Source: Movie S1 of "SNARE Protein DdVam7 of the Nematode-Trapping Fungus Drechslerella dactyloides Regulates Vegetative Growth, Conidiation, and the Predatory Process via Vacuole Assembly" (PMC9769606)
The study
The authors delete the gene for DdVam7, a homolog of the yeast SNARE protein Vam7p, in this fungus and test what it does in growth, spore formation, trapping devices and vacuoles. The fungus forms traps called constricting rings, each made of three ring cells on two stalk cells.

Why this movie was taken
It shows the wild type, the reference for companion movies of the deletion mutant and the complemented strain. A single light-microscopy view shows fungal hyphae, constricting rings and a nematode. In the paper's assays, rings are induced by adding Caenorhabditis elegans to cultures on water agar; the exact conditions for this movie are not stated. No fluorescent marker or stain is mentioned, so the colours should not be read as reporters. Scale bar 10 µm. No clock is printed and the frame interval is not given; many of the file's frames are repeats (about 114 distinct of 330).

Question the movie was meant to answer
How do a wild-type ring and a nematode behave when they come into contact, and does either change in shape, position or movement over time?

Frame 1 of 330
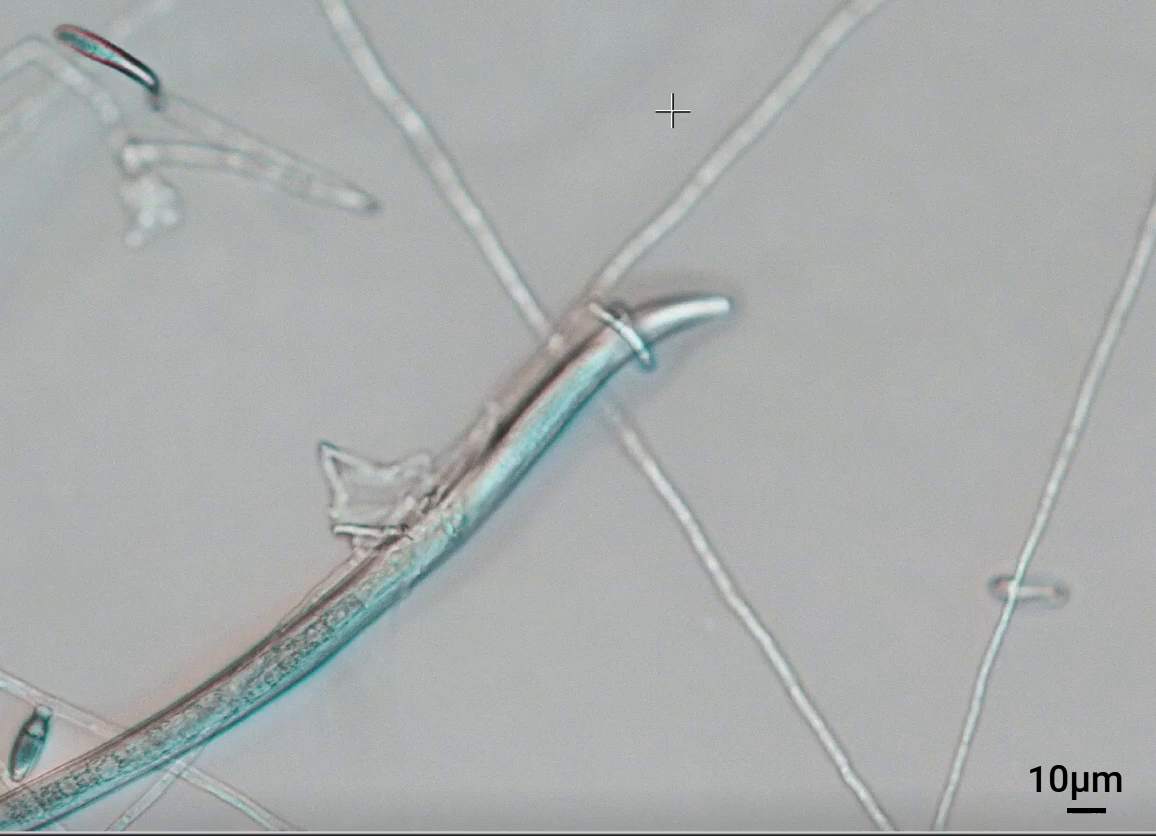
The system is a predator and its prey: *D. dactyloides* hyphae carrying constricting rings, and a nematode whose front or tail end has entered one. Each ring is three curved cells on a short two-celled stalk. In related work, touch on the inner surface triggers calcium- and G-protein-linked signalling, and the ring cells then take up water and swell inward within about a tenth of a second, clamping the prey before hyphae invade it. Yeast Vam7p is a SNARE that helps vacuoles fuse, so deleting its homolog tests whether vacuole organisation matters for building or firing the trap. This wild type supplies the normal behaviour.

Here the worm has already threaded a ring, which crosses its body as a slender band roughly 25–30 µm behind the tip. The ring cells do not look swollen and the body is not pinched in, so the trap has probably not fired, though we see it nearly edge-on. The clear region behind the tip, giving way to granular, probably intestinal tissue, suggests that this is the head. A second slender ring, with no prey in it, sits on a neighbouring hypha. The angular structure beside the worm may be fungal, but its identity is uncertain. One frame cannot show whether the worm is moving.

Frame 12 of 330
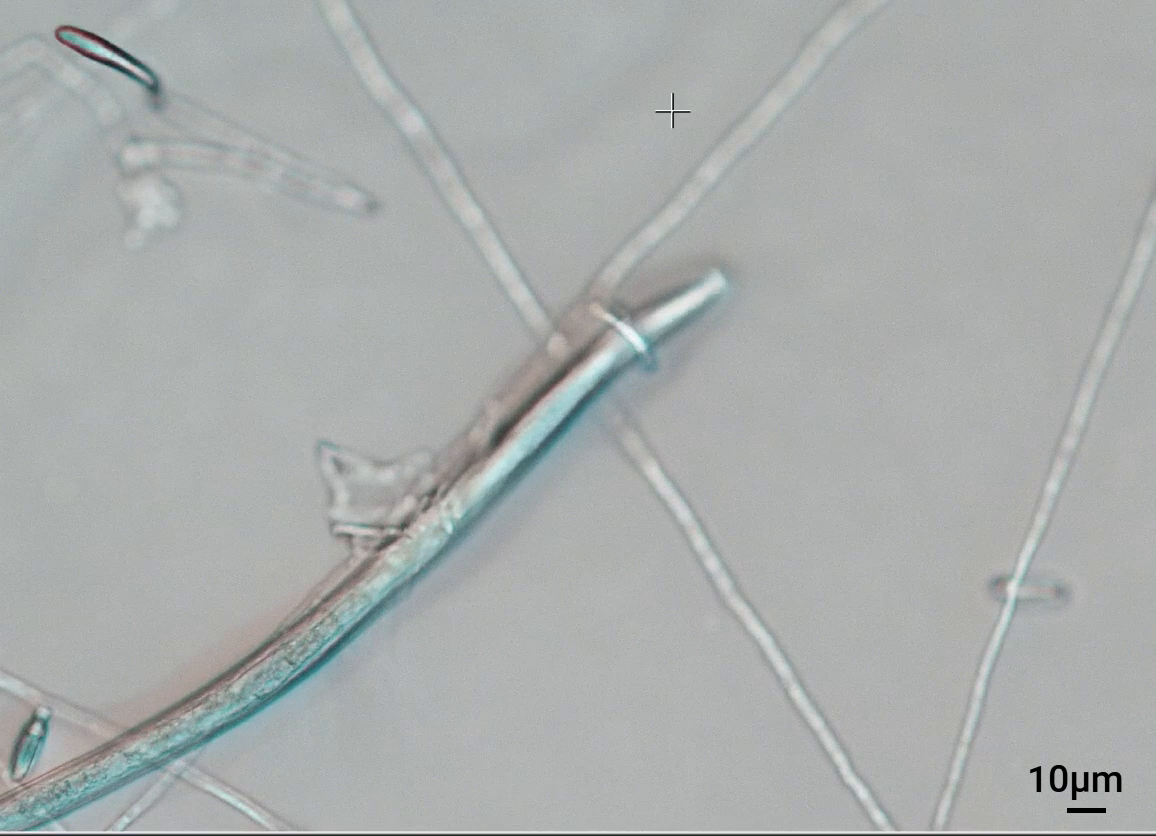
The nematode is alive and is bending its front end inside a ring that has not visibly responded. The tip barely moves at first, then swings from a sideways curve to nearly straight, probably because body-wall muscle on one side shortens while the other side relaxes against the pressurised body cavity. The straightened tip now looks blunt and squared off, which strengthens the reading that this is the head.

The bend happens mostly ahead of the ring, and the length of worm beyond it stays close to 27 µm, so the animal is neither pushing deeper nor backing out. The ring cells remain a slender band in the same place, with no inward swelling or pinched cuticle. Contact alone has therefore not yet produced visible inflation; the pressure on the inner wall may be below threshold, or a response may be delayed. The empty ring is also unchanged. The intestinal granules look smoother mainly because focus has shifted.

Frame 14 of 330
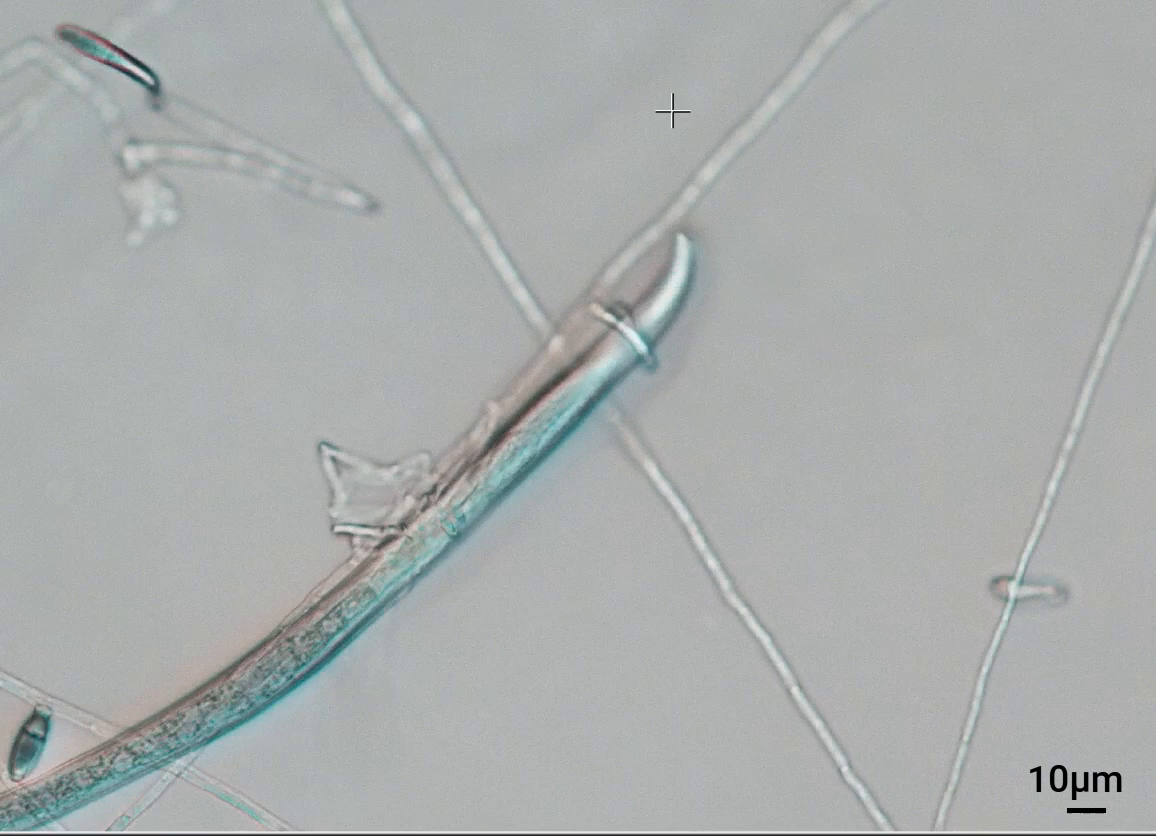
The nematode bends its front end back the other way, so the muscle on the opposite side has probably taken over the contraction. Only two frames later, the nearly straight tip has become a hook, its last part turned by roughly 50–60°, close to the sideways curve it held earlier. This return shows repeated active bending rather than a single passive recoil. It could be searching or struggling against the ring, and the frames cannot separate these.

The ring stays put as the worm flexes ahead of it, with about 30 µm of body still beyond it, so the animal gains no clear advance or retreat. The ring cells remain slender and the cuticle is not visibly pinched. Any added load on the inner wall has therefore not produced visible inflation; a small dark arc beside the ring is too unclear to count as swelling. The hooked tip now looks tapered, so its earlier blunt outline is weaker evidence for a head than I suggested.

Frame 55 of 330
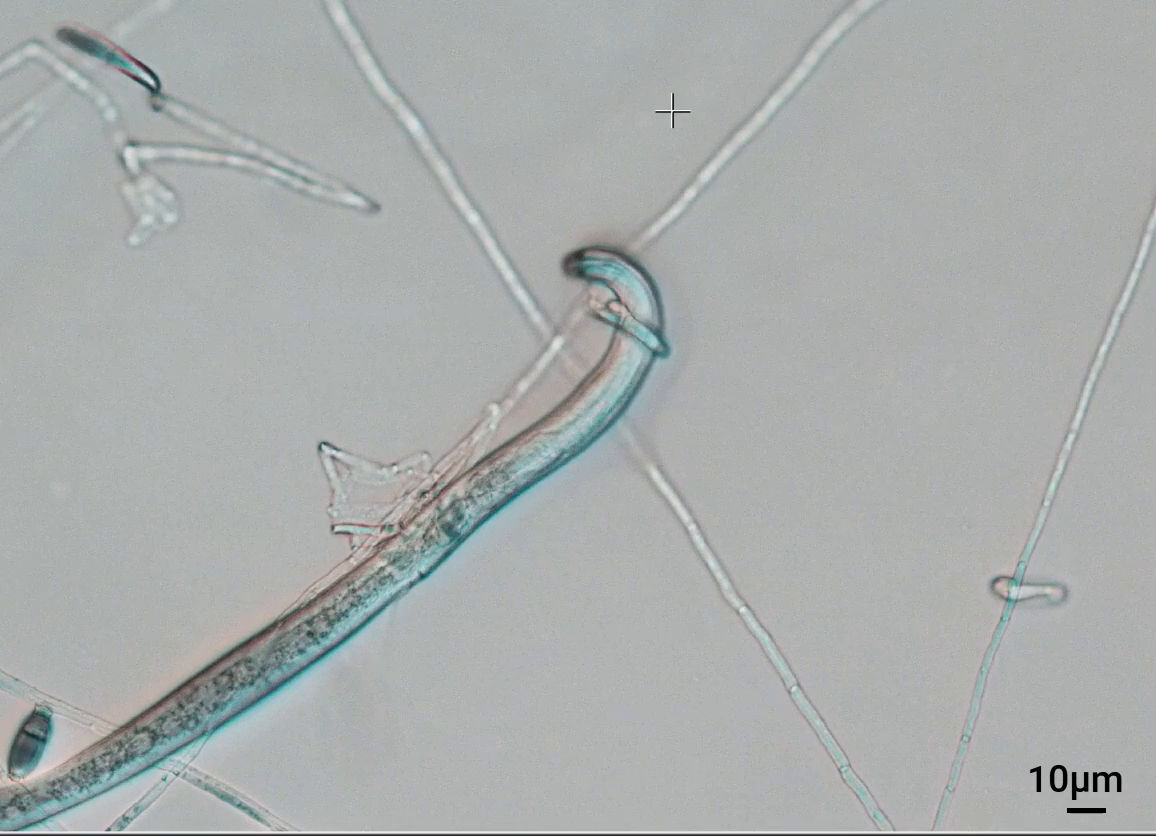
The nematode curls its front end into a tight hook while the ring holds its place without visibly firing. The bend grows steadily from the tip back: the tip turns first, swinging from a slight sideways curve through well over 90° toward the hypha, and only later does the body behind the ring arch to the same side, with an opposite curve further back. This sequence probably reflects a wave of one-sided body-wall muscle contraction moving away from the tip, as in nematode crawling, here acting against an anchor.

The wave produces little clear sliding: about 30–35 µm of body still lies beyond the ring, and the granular tissue stays nearly level with the angular structure. The ring tilts and shifts only a few micrometres, so its stalk probably flexes while keeping hold. The ring cells, now in better focus, remain slender and the cuticle shows no clear pinch, so even stronger bending has not visibly triggered inflation. The empty ring is unchanged.

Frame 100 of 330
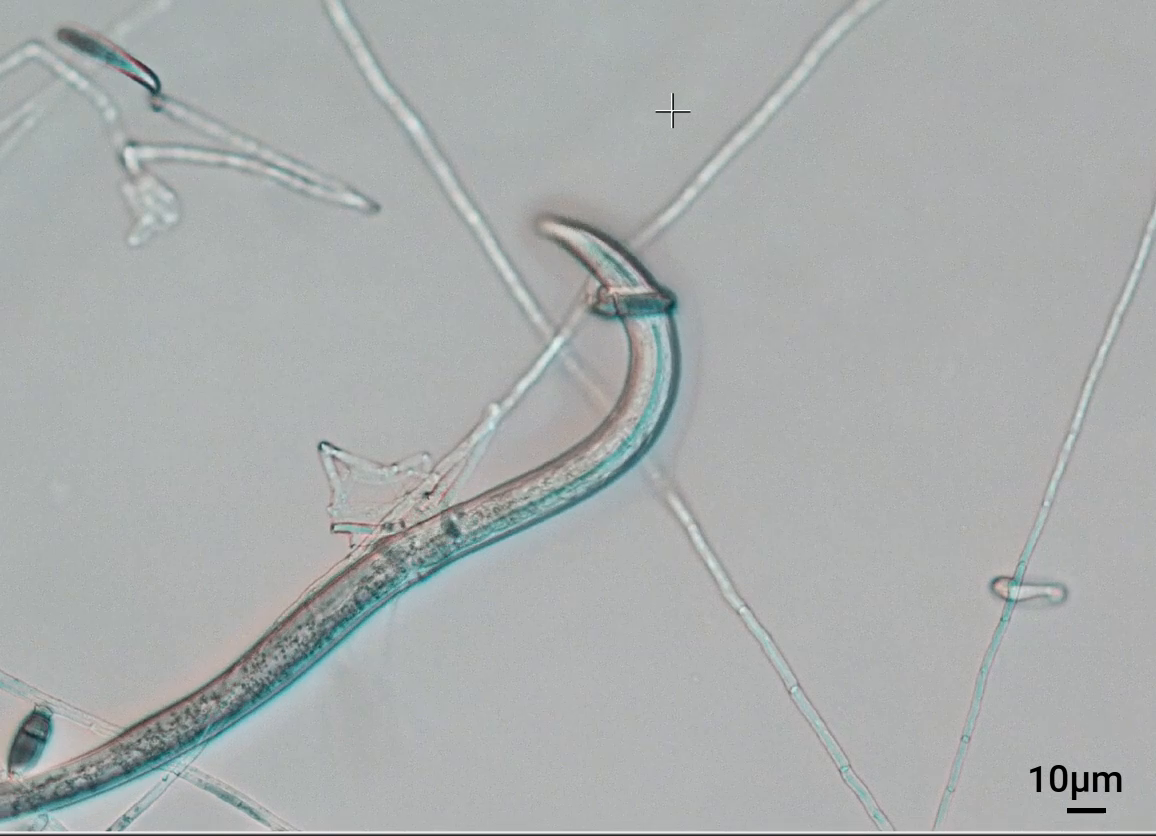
The nematode passes its bend backward along the body while the ring still holds it without clearly inflating. The hooked front end uncurls first and is nearly straight by mid-interval. The arch behind the ring then deepens steadily into a pronounced S, and finally the tip begins curving to its original side again. This order supports the idea of a contraction wave moving away from the tip, as in forward crawling: the opposite curve farther back shifts about 25 µm away from the ring.

The wave brings little progress, because the body beyond the ring lengthens only from about 28 to 32 µm. Bending therefore probably loads the ring and stalk more than it moves the animal. The ring swivels from oblique to nearly crosswise, with the worm lying toward its side away from the stalk.

The ring band looks broader and darker, but this came with the swivel, and the body runs straight-sided through the ring with no pinch, so it is not good evidence of swelling. The empty ring is unchanged.

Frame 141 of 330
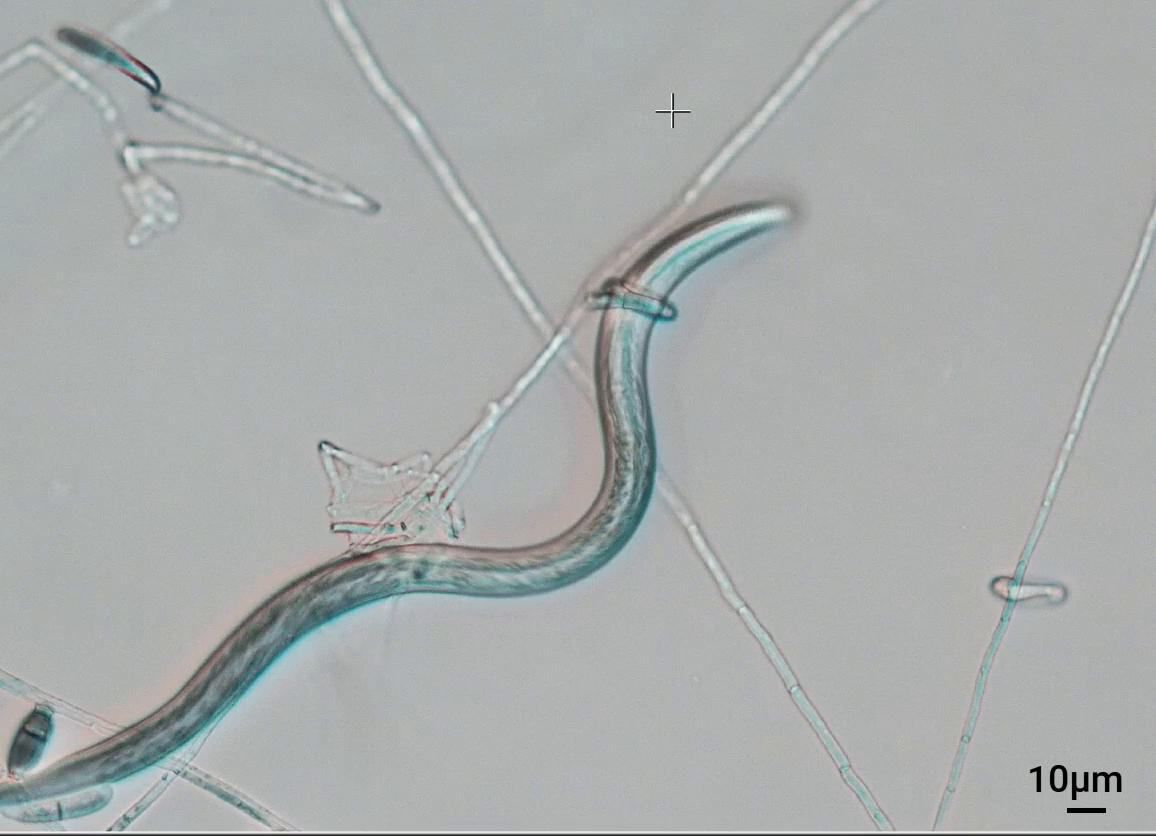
The nematode now pushes deeper through a ring that remains open. Its tip leaves the hypha side, swings through upright (blurring, so probably lifting out of focus) and curves the opposite way, while the arch behind the ring shifts back and deepens. Body beyond the ring grows from about 32 to nearly 50 µm, mostly after the tip has passed upright. Waves travelling back from the tip would push the animal tip-first, so this one has probably gained enough traction to slide. This fits a head, although a reversing worm could lead with its tail.

The ring cells look thin again, the worm leaves a gap on the side away from the stalk, and its sides run straight through the ring, so the earlier broad, dark band was tilt and the trap has not inflated. Sliding contact has therefore not yet visibly fired it.

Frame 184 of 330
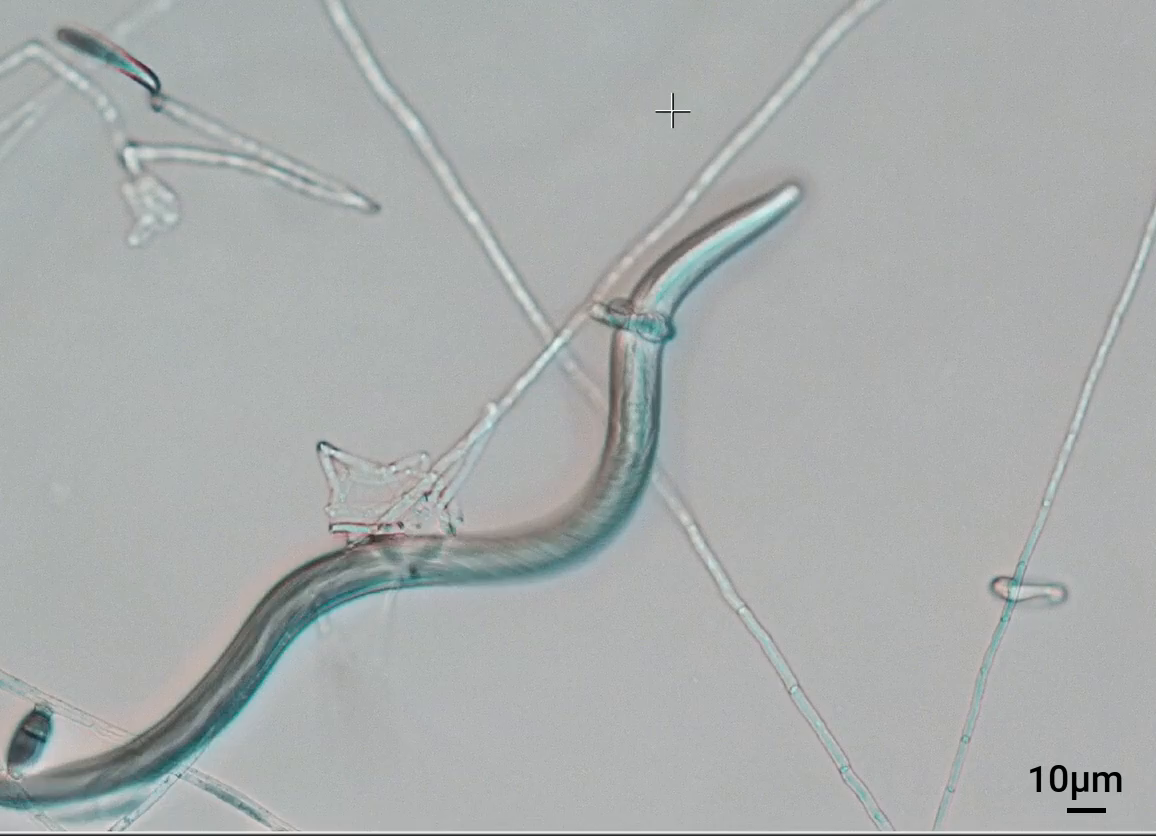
The trap fires and the nematode reverses. At first the worm is still crawling deeper: the arch behind the ring keeps moving back, from about 43 to 67 µm behind it, and the body beyond the ring lengthens from about 49 to 55 µm. Then, around frames 171–174, the ring cell away from the stalk starts to bulge, closing the gap there. It grows from about 4 to 7–8 µm thick by the end, and near frame 181 a second cell, beside the stalk, suddenly rounds up. The cells therefore appear to inflate one after another, probably as water enters and drives the wall inward.

The first bulge shows while the body is still sharp. Only afterwards, at about frame 176, does the body behind the ring blur, and its curves start travelling toward the ring, the opposite of their earlier direction, by 20–30 µm. The order suggests that squeezing set off an escape. In *C. elegans*, harsh touch to the head triggers rapid reverse undulation (PMC7986531), which would fit if this end is the head. Body beyond the ring falls only slightly, to about 53 µm, so any slip is small.

The empty ring stays slender, so the response is local.

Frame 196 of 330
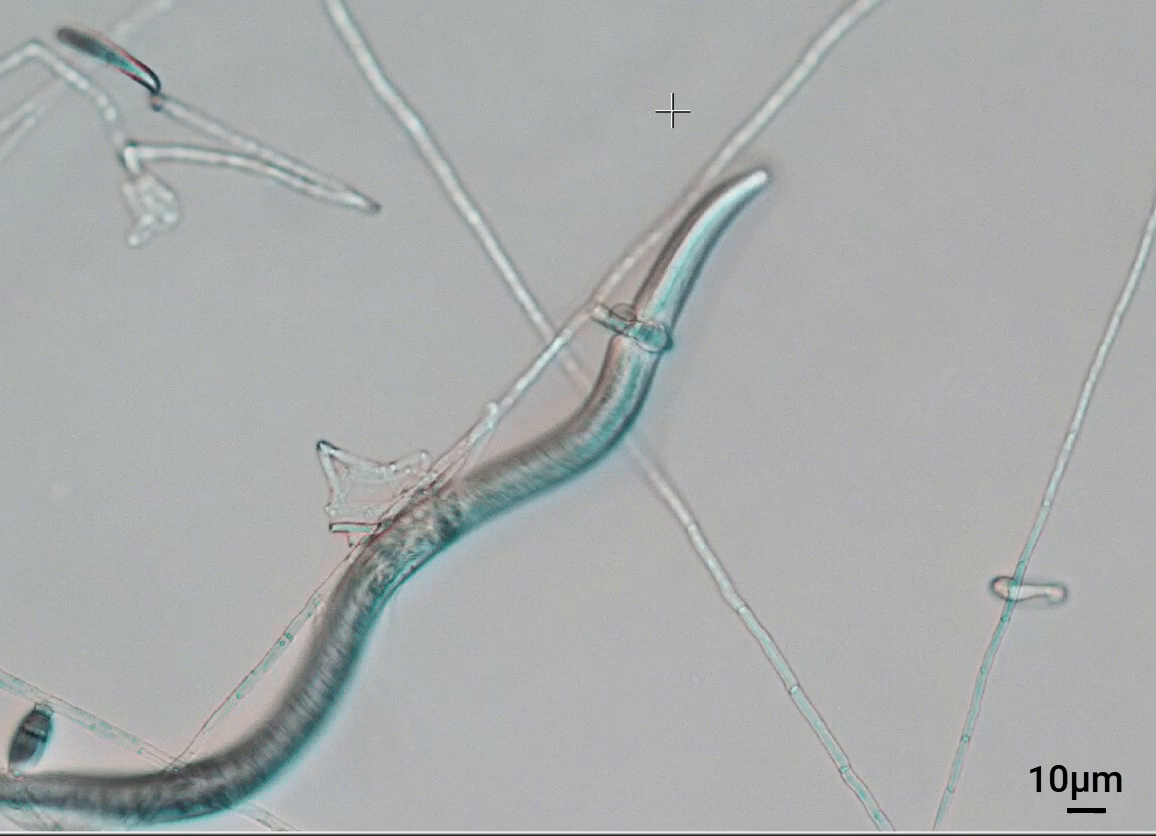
The fired ring stays inflated while the nematode keeps trying to back out. The ring cells remain thick and rounded, with the outer lobe about 7–8 µm across against roughly 5 µm for the empty ring, and the gap away from the stalk has not reopened. In related work, ring-cell expansion during inflation is irreversible (PMC10651832), so persistence fits inflation better than tilt. The worm's outline now also dips inward between the two lobes, where it ran straight before firing.

The worm is not paralysed. The arch behind the ring moves about 30 µm toward the trap and shrinks against it, and the next curve follows by a similar distance, uncovering a septate hypha. This continues the wave direction that began when the ring swelled, opposite to the earlier forward strokes. The front end swings gradually toward the hypha at the same time.

The animal barely withdraws: about 50 µm still lies beyond the ring. The trap itself is pulled a few micrometres early on and then holds still, so its stalk probably flexes and takes the load. The empty ring is unchanged.

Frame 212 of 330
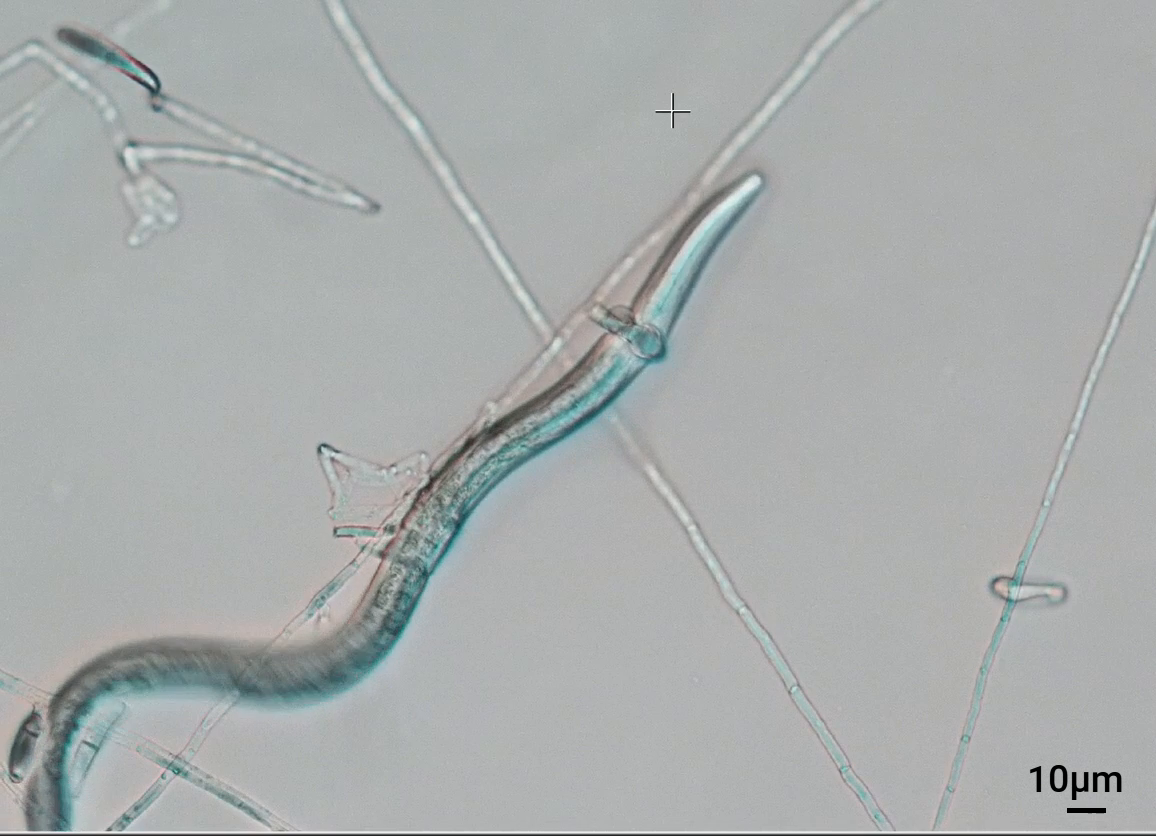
The nematode continues to drive waves toward its trapped end, but the ring keeps hold of it. The arch just behind the trap flattens gradually, while the curves farther back deepen and shift roughly 35–45 µm along the body toward the ring. In *C. elegans*, waves moving from tail to head drive backward crawling, so if the leading end is the head, this is a reversal; it has kept the same direction since the ring swelled. Much of the body lies out of view, so the stroke cannot be followed to its source.

The attempt produces no clear withdrawal: about 50 µm still lies beyond the ring, which moves only about 1 µm. The front end hardly bends now, while the rear remains active, so muscle still works.

The ring cells stay thick and rounded, about 8 µm across at the outer lobe, with no gap reopening. On the stalk side the cuticle dips inward by some 3–4 µm at the ring, in a body about 11 µm wide nearby, so the swollen cells are constricting it; the outer lobe hides the other side. The empty ring is unchanged.

